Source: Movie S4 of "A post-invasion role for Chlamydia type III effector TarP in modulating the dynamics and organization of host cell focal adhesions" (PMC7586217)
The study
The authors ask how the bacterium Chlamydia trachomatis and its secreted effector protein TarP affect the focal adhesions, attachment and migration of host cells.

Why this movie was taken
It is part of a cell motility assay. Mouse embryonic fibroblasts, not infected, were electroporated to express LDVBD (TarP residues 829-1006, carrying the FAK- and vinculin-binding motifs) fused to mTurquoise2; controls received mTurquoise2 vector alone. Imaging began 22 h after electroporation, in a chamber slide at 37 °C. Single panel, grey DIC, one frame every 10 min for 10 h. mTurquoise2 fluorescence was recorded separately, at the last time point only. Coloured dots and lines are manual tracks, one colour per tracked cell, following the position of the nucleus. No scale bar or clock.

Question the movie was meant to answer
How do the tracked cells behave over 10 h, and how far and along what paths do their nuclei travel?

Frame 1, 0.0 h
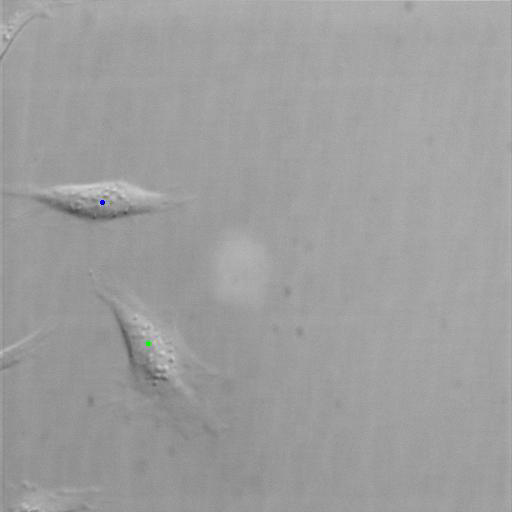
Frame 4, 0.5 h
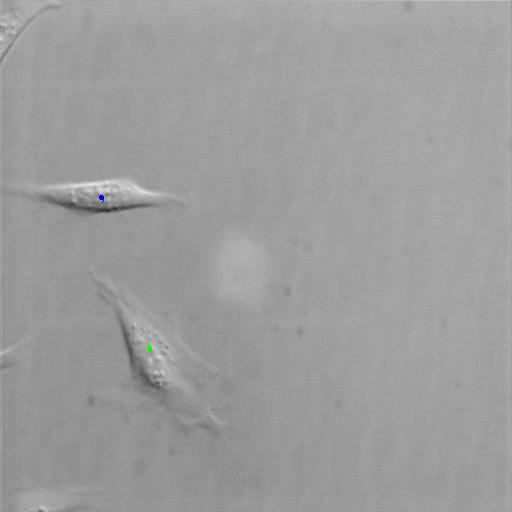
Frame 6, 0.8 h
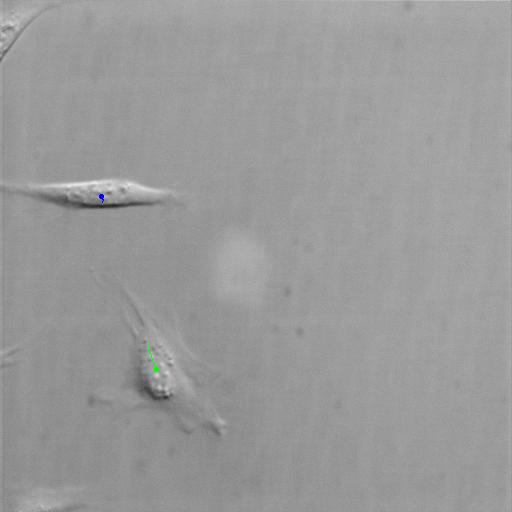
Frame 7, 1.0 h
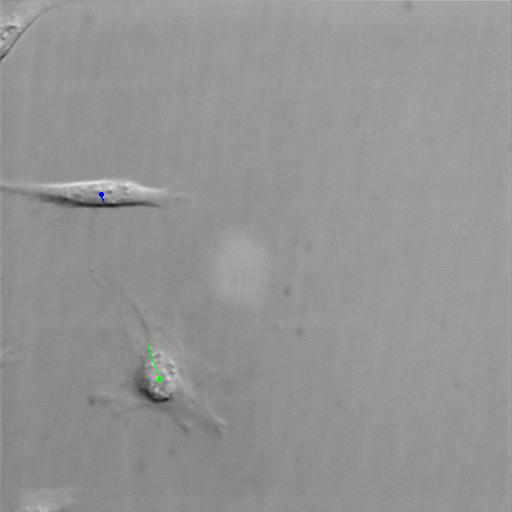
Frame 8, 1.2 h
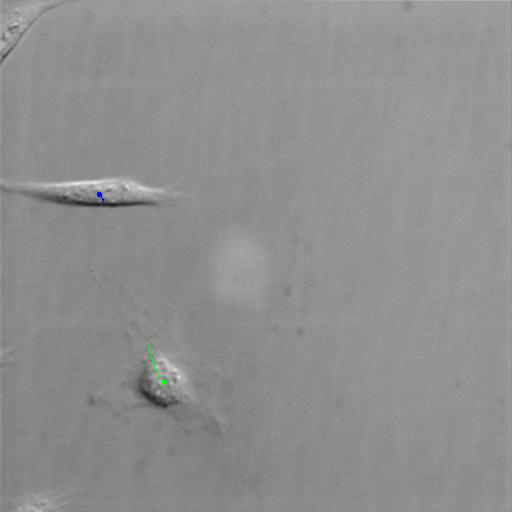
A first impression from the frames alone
Re-extension toward the old tail has a repeatable length ceiling. Seen: after the tail is lost, the cell sends processes back to that side at about 2.8 h, 7.3-7.7 h and again after 9.5 h, with weaker tries at 1.5-1.7 h and 5.7-6.2 h. The two longest end at or just short of the level of the original tip and are then withdrawn. The last is still growing when the movie ends. The second long one runs beside the first route. Inference: retained fibres, deposited matrix or adhesion remnants may act as a spatial memory that guides growth and sets where it stops. Alternatives are cytoplasm refilling a retained membrane tube, or a mechanical length limit set by the cell.

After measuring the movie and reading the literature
A fibroblast reaches back to its abandoned tail
After pulling in its tail, one slow fibroblast twice sent a long arm back to about the spot where the old tail tip had left a speck on the dish; the speck changed when the second arm arrived, but two events in one cell cannot show that it guided or stopped them.

The claimed length ceiling does not stand, and the test that would show guidance, removing the old trace, cannot be run on this movie. In the one cell studied, 2 of 5 tries reach the old tip level. Measured from the nucleus, the long processes are longer than the original tail, 138-144 px against 94-102 px, so only the place is shared. Since the nucleus barely moves, a fixed place and a maximum length set by the cell predict the same endpoint. In the vector-only movie one process later passed its earlier tip by some 60 px, though that cell was moving and is a weak comparison.

The events themselves are real. The cell expresses the TarP LDVBD fragment: Fig. S5 prints this movie's last frame under that label, with the cell fluorescent. It pulls in a tail during the first hour. A long process returns at 2.8 h and another at 7.0-7.7 h; both are withdrawn. Weaker ones appear around 1.3-2.0 h and 5.5-6.5 h, and one is unfinished at the end. The stage does not drift.

What the reader missed is that the old tail left visible things on the dish. A speck with a short stub marks the old tip and a separate line lies to its right. They are faint: above the 95% level of empty background but not the 99% level, and part of the line later fades. The fine tips of both long processes end within 2-8 px of the speck, read by hand. When the second arrives the speck loses nearly half its contrast and does not recover, while static dust stays the same. Contact is a fair inference for that process. The first came as near and left the speck unweakened, so the change follows 1 of 2 arrivals.

The routes suggest two mechanisms, both inferred. The first process appeared within ten minutes and lined up with the stub, as refilling of a thin tube would, but no fibre was resolved across the gap. The second was thick, branched and curved, and looks like fresh protrusion. The cell also put out lasting, shorter processes on new ground. Spatial memory is possible but unproved.

The paper reports nuclear tracks and speeds only. Re-use of footprints, trails and retraction fibres is well described, so this is at most a new case of a known kind. A useful test would be membrane and integrin labels at one-minute intervals, with the speck ablated between extensions, in LDVBD and control cells.

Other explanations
1. Cell-set axis and length limit: the cell keeps its polarity axis and makes processes up to a maximum length set by tension or material. For: both long ones measure 110-115 um from a nearly static nucleus. Against: no other sector reaches this, and the shared endpoint would be chance. About 35%; not separable here.
2. Refilling of a retained membrane tube. For, extension 1: very fast (one 10 min interval), straight onto the stub, distal swelling joined by a thin thread at f19, speck left intact. Against: no fibre resolved in the gap. For extension 2: thick, side-branched and off the old line, so unlikely. About 40% for extension 1, under 10% for extension 2.
3. Ordinary protrusion and withdrawal, with endpoints picked after the fact from two events. About 25% as the whole account.
4. Imaging artefact (drift, focus, illumination): excluded for the processes, under 3%.
5. Effect of LDVBD making adhesions persist. The cell is LDVBD-positive and the paper reports stabilised adhesions, so old sites might last longer. Untested: remnants in the control were not measured. About 15% as a contributor.
These rivals overlap, so the figures do not add to one.

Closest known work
Nearest: PMC8257581 (opened, passages): MDCK cells on fibronectin patterns leave long-lived footprints and reverse at the edge of the visited area, overshooting and extending it a little. Same: old territory favoured, its edge matters. Differs: whole-cell motion, many cells, conditioned-substrate tests.
PMC7190671 (opened, passages): HT1080 cells extend leading protrusions toward and over exosome deposits and follow them. Same: protrusion onto deposits left by cells. Differs: labelled deposits, quantified, leading edge.
PMC10431708 (opened, passages): fibroblasts leave stable retraction-fibre tracks anchored by beta5 integrin; cancer cells adhere to, follow and erase them. Same: fixed fibroblast remnants, and a remnant altered after contact. Differs: another cell type reads them.
PMC7614879 (opened, passages): daughter cells respread along retraction fibres into the mother's footprint. Same: re-occupation of old footprint. Differs: mitosis, attached fibres.
PMC7617726 (opened, passages): review of retraction fibres and migrasomes; background only.
Left as new: one interphase cell whose former tail side re-extends twice, by two routes, to one remnant. I did not see this in the passages opened.

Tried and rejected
Kymographs with automatic tip finding: the fixed threshold broke up at gaps and the shifted background strips crossed other objects (99.9% value 56-73), so tip lengths from it were not used; tips were read by hand.
First fibre test with two-sided profiles: replaced by segment tests against 400 random empty segments.
Polar reach and footprint map: the mask includes the painted green track, and reach is from one fixed point, so used only for comparing sectors.
Continuous old tube as guide for extension 2: rejected on its route.
Searches for rear re-extension and retraction-induced protrusion gave nothing closer.

